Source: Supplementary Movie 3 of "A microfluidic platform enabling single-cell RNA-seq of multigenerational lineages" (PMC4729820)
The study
The authors build a microfluidic device that captures single cells, cultures them for several generations under time-lapse imaging, and allows cells to be collected off-chip for single-cell RNA-seq. They use mouse L1210 lymphocytic leukemia cells and primary mouse CD8+ T-cells.

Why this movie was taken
It documents the fluidic step meant for retrieving cells. The cells are L1210; the image is unlabelled, transmitted-light, greyscale, with one field of view. Each lane of the device is a serpentine channel with a row of trapping pockets, flanked by bypass channels (the wide vertical channel at the left edge is probably one of them). Flow is driven by pressures set at separate ports; during this procedure the operator changes the pressure difference across the lane while flow along the bypass channel is maintained. Channels are 17 µm deep. No clock or scale bar is printed; frame interval and playback speed are not given.

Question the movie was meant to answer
How do the cells in a lane respond, individually or together, when the pressure difference across the traps is changed?

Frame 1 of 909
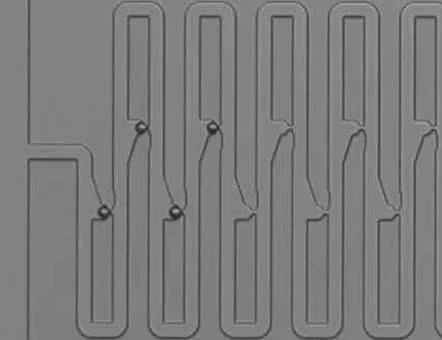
These are L1210 cells, mouse lymphocytic leukemia cells that grow in suspension and hold themselves round by cortical tension. They have little adhesion to the walls, so fluid forces mainly decide where they stay. Each pocket tapers to a gap narrower than a cell, a shortcut to the next limb of the serpentine. In hydrodynamic traps of this kind, flow through an empty gap draws a cell in; the cell then partly plugs it, more fluid takes the long loop, and later cells or daughters pass on to the next free pocket.

Four cells now sit singly at the gaps of the first four pockets from the probable bypass channel, while the six further pockets in view are empty. This unbroken run fits sequential filling from the bypass side, although one frame cannot show whether they are siblings or were loaded separately. The cell bodies remain round, with smooth dark rims and bright centres from refraction, and none visibly squeezes through its gap, so the holding pressure is probably below what would force a cell through. No cell is visibly dividing.

The experiment asks whether reducing or reversing the pressure difference frees these cells, one by one or together, and whether restoring it reseats them. A single frame cannot reveal flow, but their seating suggests a pressure drop from the bypass side into the lane.

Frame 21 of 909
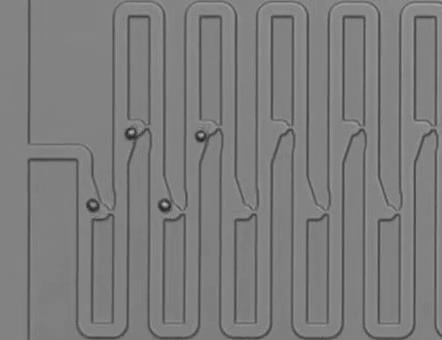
All four L1210 cells have been pushed out of their pockets together, which points to the pressure difference across the lane reversing rather than just falling to zero. They stayed seated for most of the interval, then began backing away from their gaps at nearly the same moment and now lie about one cell diameter away, where each pocket opens into its channel. Cells in the lower pockets moved up and those in the upper pockets moved down; in both cases this is back along the serpentine toward the probable bypass channel.

Such matched timing, distance and direction fit passive transport by a shared flow, since in liquid-filled channels a pressure change reaches every trap almost at once. Independent crawling would not produce this. No cell lags or trails a visible tether, supporting weak adhesion, and all remain round, so holding left no obvious lasting deformation. Whether they will continue to the bypass is not yet shown.

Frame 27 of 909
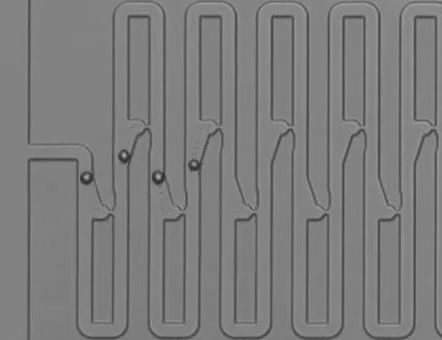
The reversed flow is still carrying all four L1210 cells back along the serpentine, and each has moved roughly two more cell diameters toward the probable bypass. They remain one per limb and in their original order, now at the narrow end of the tapered section leading from each pocket. Their continued travel, with no return toward the gaps, strengthens the case for sustained reverse flow over a brief pressure pulse.

The first and third cells keep nearly identical pace, while the second, close against its tapered wall, covers slightly less ground. Drag near the wall or a slower local streamline probably explains that better than adhesion, because this cell never stops. The fourth cell is slightly smaller and also runs close to a wall, yet it does not lag, so wall proximity alone is not the full answer. All four stay essentially round, suggesting that cortical tension withstands this gentle shear. None has reached the bypass.

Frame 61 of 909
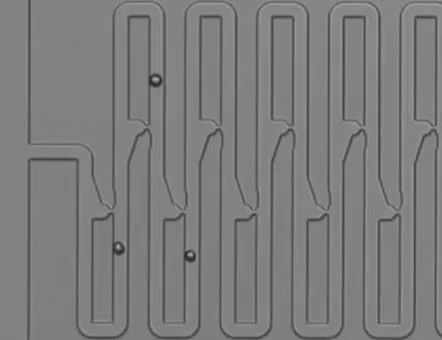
The reversed flow has released the first L1210 cell and moved the other three into the long loops, where they have now come to a stop. The cell nearest the bypass ran along the entry channel to its mouth; just afterwards a faint streak, blurred along the direction of flow, appears in the bypass beside the lane wall. That is most likely this cell, swept off by bypass flow much faster than the lane's.

The other three slowed in two stages. Each first dropped three- to fourfold as it passed the back of the next gap, the third and fourth while the departing cell still moved fast. This timing suggests that an empty gap takes most of the flow and leaves the loop a minor share. After the exit all three then slowed together to a near standstill, so the pressure difference across the lane has probably fallen close to zero.

Flow through the gaps pulled the cells toward that side, and the second nearly touched its gap, yet none lodged. The pressure change acts on all the cells together, but the cell nearest the bypass reaches the exit first.

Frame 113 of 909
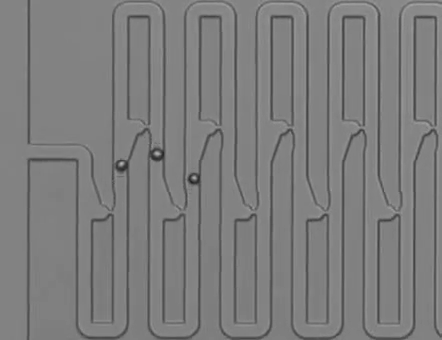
The flow along the lane has switched back to its trapping direction, so the three remaining L1210 cells are returning toward the pockets they left. They first stood still, then turned within the same short window and retraced their paths in step, again as passive particles in a shared flow. Each is now back in the limb leading to its own pocket, but none has reseated, and the first cell has not returned.

All three kept a steady slow pace in the loops, then moved nearly three times faster after passing the back of the empty gap beside them. The second cell passed and sped up first, while the others stayed slow, so local gap flow rejoining the loop explains this better than rising pressure. Each also shifted slightly away from the gap wall, as outflow from the gap would push it. The factor is close to the drop seen at the same places under reversed flow, which suggests that the loop carries roughly a third of the lane's flow in either direction.

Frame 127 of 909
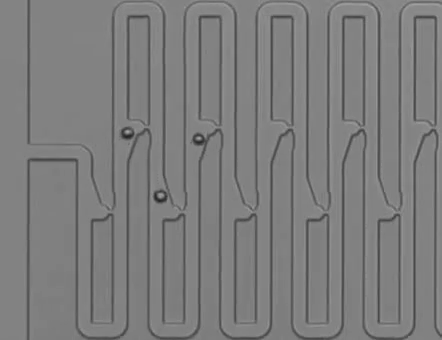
The restored trapping flow has carried all three remaining L1210 cells back into the open part of their own pockets, in their original order. Each is now about one to one and a half cell diameters short of its seat at the gap. They move smoothly and in step, as expected of passive particles in one flow.

The second cell entered its widening pocket first and has travelled least. The other two also slow once inside, probably because the same flow spreads over a larger cross-section. All three follow the taper sideways toward the gap, consistent with gap flow drawing them in, though the widening channel alone could shift them somewhat.

None has lodged yet, so capture rather than bypass through the loop is still unproven. The first pocket stays empty: reversing the pressure has not brought back the cell that left.

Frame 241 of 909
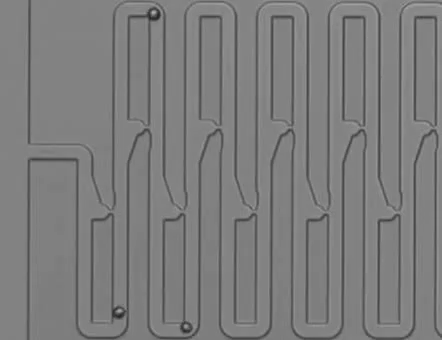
The pressure difference has now driven a full capture and release cycle: restored forward flow reseated all three L1210 cells in their own gaps, then a second reversal expelled them together. This settles the earlier doubt about capture. The gap flow drew each cell in rather than letting it pass into the loop, and the cells stayed put until they backed out in step.

They kept their order and are now deep in the loops, the third and fourth at the bends and the second just short of one. Again each passed the back of an empty gap without lodging, so the traps so far hold cells from one side only.

The cells again slowed about threefold beyond those gaps, but this time they held that pace instead of stopping. The lasting threefold drop therefore fits the gap's share of the flow, while the halt in the first release needed the pressure difference itself to fall. The second cell again lags its neighbours by about a tenth, still unexplained. All look round, so repeated seating left no visible deformation. None left the lane; with sustained reversal, the second should exit next.

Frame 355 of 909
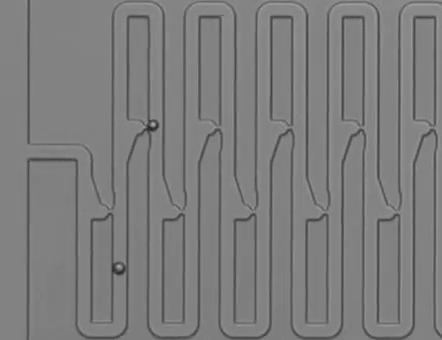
Sustained reverse flow has now taken the second L1210 cell out of the lane, as expected from its place in the queue. It climbed into the first pocket, ran along the entry channel to its mouth, and then a brief blurred streak in the bypass shows it most likely being swept away. The third cell passed behind the first gap and is next in line, but the fourth is stuck behind the second gap, where it has stayed for the latter part of the interval. The traps are therefore not strictly one-way: flow drawn through an empty gap can also hold a cell from behind. Its slightly smaller size or its path close to that wall may explain why only this cell caught.

The cells nearly tripled in speed on leaving their loops, consistent with loop and gap sharing the flow. The third then fell back to its usual loop pace and held it well after the fourth had lodged, so the plugged gap added little resistance. Only after the second cell's exit did the third slow, coming to a near standstill. The operator probably cut the pressure difference, as after the first release. Both remaining cells look round.

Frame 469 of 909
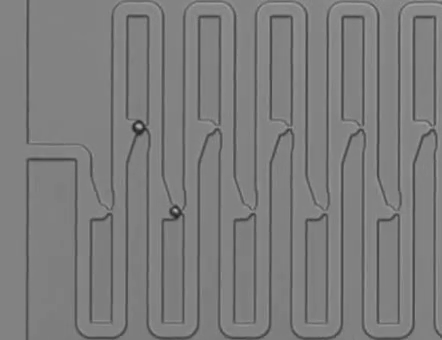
The lane has returned to forward trapping flow and recaptured both remaining L1210 cells, each one pocket closer to the bypass than before. The third cell now sits in the second pocket, vacated by the cell that left, and the fourth in the third pocket. Capture therefore depends on which open trap the flow brings a cell to first, not on anything that returns it to its former place.

Both cells began to move within the same short window. The fourth came off the back of the second gap as soon as flow reversed, so flow rather than firm adhesion had probably held it there. It lodged first because it had only a short channel to cross, which carries the lane's full flow. The third crept up its loop, then moved about two and a half times faster past the first gap. It kept its pace as the fourth seated, so the loop around an occupied trap stays open.

Both cells remain round and still, and the second has not returned.

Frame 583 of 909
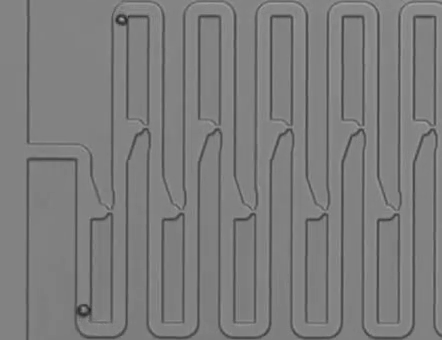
Another pressure reversal has expelled both remaining L1210 cells together and is carrying them back along the serpentine. They stayed seated at first, then left within the same short window and covered almost equal distances, as passive particles in a shared flow would. Both have now rounded the bends of their loops: the third is in the limb leading up to the first pocket, and the fourth is one loop behind.

Each slowed about threefold after passing the back of an empty gap, then held a fairly steady pace. The gap taking most of the flow explains this without a pressure fall. The fourth cell passed the very gap that had held it from behind, slowing further for a moment beside it but not lodging. It approached nearer mid-channel than before its capture there, so its path or the local flow probably mattered as well as its size.

Both cells remain round after another seating. If reversal persists, the third should exit next.

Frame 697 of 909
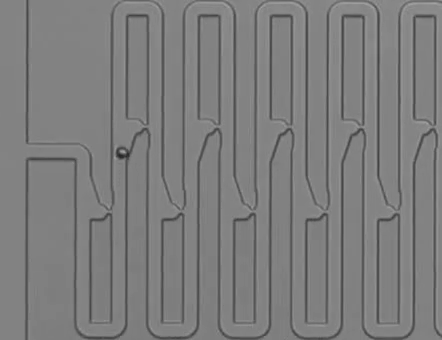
The reversed flow has released the third L1210 cell, as expected, and restored forward flow is now bringing the fourth back into the second pocket, one nearer the bypass than its last seat. Each long reversal has so far delivered one cell, always the one at the head of the queue, so stopping the reversal in time lets cells leave singly although all feel the same flow.

Both cells nearly tripled in speed together on leaving their loops, where loop and gap flow merge. The third ran to the mouth of the entry channel, and a blurred streak far along the bypass just afterwards is most likely this cell being swept away. While it was still running out at full speed, the fourth lodged briefly behind the first gap, a second capture from behind. Falling pressure cannot explain that stop; flow through the open gap can, since the cell had come along close to the gap-side wall. It slipped free after the exit, crept a little way down the loop and came to rest, as the pressure difference probably fell close to zero. It then turned back with the restored flow, which argues against firm adhesion.

The fourth cell remains round and has not yet reseated.

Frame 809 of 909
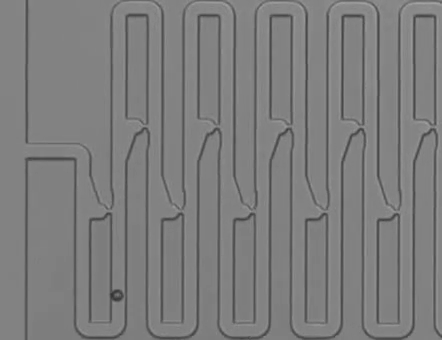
The fourth L1210 cell, now alone in the lane, has gone through another full capture and release. Forward flow drew it from the mouth of the second pocket into the gap, where it sat still. The pressure difference then reversed, backing it off the gap and carrying it past the back of the first gap. It is now well down the loop leading to the first pocket, one loop from the exit. It responds much as it did with neighbours present, so seating and release depend on local flow rather than on other cells.

The cell slowed four- to fivefold just beside the first gap, then recovered to roughly a third of its earlier pace. Loop–gap flow sharing fits the lasting drop. The extra slowing is probably a near-capture, since the cell grazed the same gap that had briefly held it in the last reversal. This time it approached nearer mid-channel and kept going, so a small difference in path may decide whether a cell lodges from behind.

It remains round after repeated seating. If reversal persists, it should leave last.

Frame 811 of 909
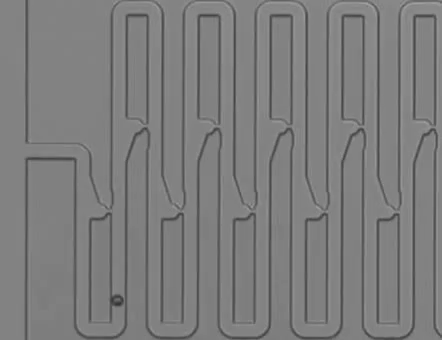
The reversed flow is still carrying the last L1210 cell down the loop toward the first pocket. In this very short interval it advances a little under half a cell diameter, with no stop or turn, so the pressure difference has evidently not yet been switched back. The cell has not reached the bend and remains in the lane.

It keeps the same slight offset toward the gap-side wall. It spans roughly four-fifths of the channel width, which leaves little room to drift sideways, and its continued movement so near that wall argues against firm adhesion. It remains round, so this close fit and the drag it brings cause no visible deformation, probably because cortical tension easily resists such gentle shear.

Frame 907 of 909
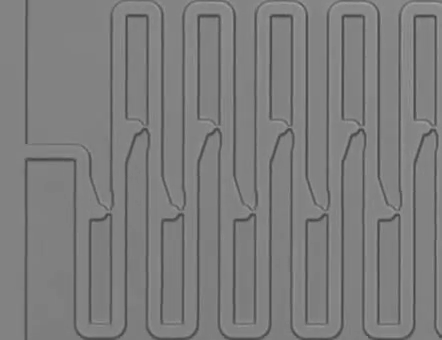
The reversed flow has now released the fourth and last L1210 cell, leaving every pocket in view empty. The cell rounded the bend without pausing, climbed the first loop at a nearly constant pace, then moved two and a half to three times as fast through the open first pocket and entry channel. With no other cell in view to plug a gap, this supports loop and gap flows merging there. The steady pace up to that point means the pressure difference held until the cell was out. It ran to the mouth of the entry channel, and a faint streak well along the bypass just afterwards is most likely this cell. To get that far so soon it must have moved several times faster than in the lane, so bypass flow evidently takes over once a cell is out.

Across the movie, the cells shared each pressure change but left singly, in their original order. The single-file serpentine preserves that order, which should let each collected cell be matched to its imaged history. The cell still looked round at the mouth, so handling caused no visible deformation, though shape alone does not establish viability.

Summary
Each L1210 cell stays where trapping flow presses it against a gap narrower than itself, and its weak adhesion and round, tense cortex let reverse flow lift it off. Four cells start singly in the first four pockets (frame 1). A reversal expels all four together (by frame 21), and the first leaves (before frame 61). Forward flow returns the other three (frames 113–127) and reseats them before a second reversal, under way by frame 241. The second leaves by frame 355, with the fourth held behind an empty gap. Forward flow recaptures the third and fourth, each one pocket nearer the bypass (frame 469). A third reversal expels both (frame 583); the third leaves, while the fourth catches briefly behind the first gap and then turns back (by frame 697). The fourth seats once more, is released by a fourth reversal (by frame 809), and leaves by frame 907. Cells move roughly three times slower in the loops in either direction, where an open gap probably takes most of the flow. With no clock, only frame numbers give timing.

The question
The cells respond together but leave one at a time. Each pressure change moves the cells within the same short window and in the same direction along the lane (frames 21, 113, 241, 583), as expected of passive particles in one flow. Small differences come from local flow, contact or the wall, most clearly the fourth cell's hold-ups behind empty gaps (frame 355; between frames 583 and 697). After each of the first three exits the remaining cells slow to a stop before turning back, so the pressure difference was probably lowered through zero once a cell was out. Restored flow reseats the remaining cells (before frame 241; frame 469), and each long reversal removes only the head of the queue (by frames 61, 355, 697, 907). Just after each exit a brief blurred streak appears in the bypass, always on the same side of the lane mouth, so bypass flow most likely carries each cell away much faster than the lane does. The authors' flow simulation (Supplementary Movie 4) likewise shows lane flow reversing as an outlet pressure is raised. The movie answers the question clearly for direction, synchrony and order; pressures are inferred from motion, and collection itself is not visible.

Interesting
1. The fourth cell, the smallest by roughly a tenth, lodged behind an empty gap twice (frame 355; briefly before frame 697) in six passes under reverse flow. The second and third never did, also in six. It later passed both gaps freely (by frames 583 and 809), approaching farther from the gap-side wall. Path and size together probably decide this; brief adhesion is possible. Confidence is modest, from one cell. Many passes by cells of measured size, with tracer beads and an anti-adhesive coating, would separate these causes.

2. The cells look round after several seatings, suggesting that holding forces stay within what the cortex resists or quickly recovers from. I am fairly confident about shape at this resolution, but not about internal stress. Faster, sharper imaging, mild actin disruption, and calcium, viability and stress-gene measurements against untrapped cells would test this.

3. The second cell lagged its neighbours by roughly a tenth in two separate reversals (frames 27 and 241). When the third cell later left the same pocket it nearly kept up with the fourth, hinting that the lag belongs to the cell more than to its pocket. Wall drag, size or weak wall contact could explain it; confidence is low. Repeated runs tracking each cell's size and lateral position, plus a cell-cycle reporter, could test this.

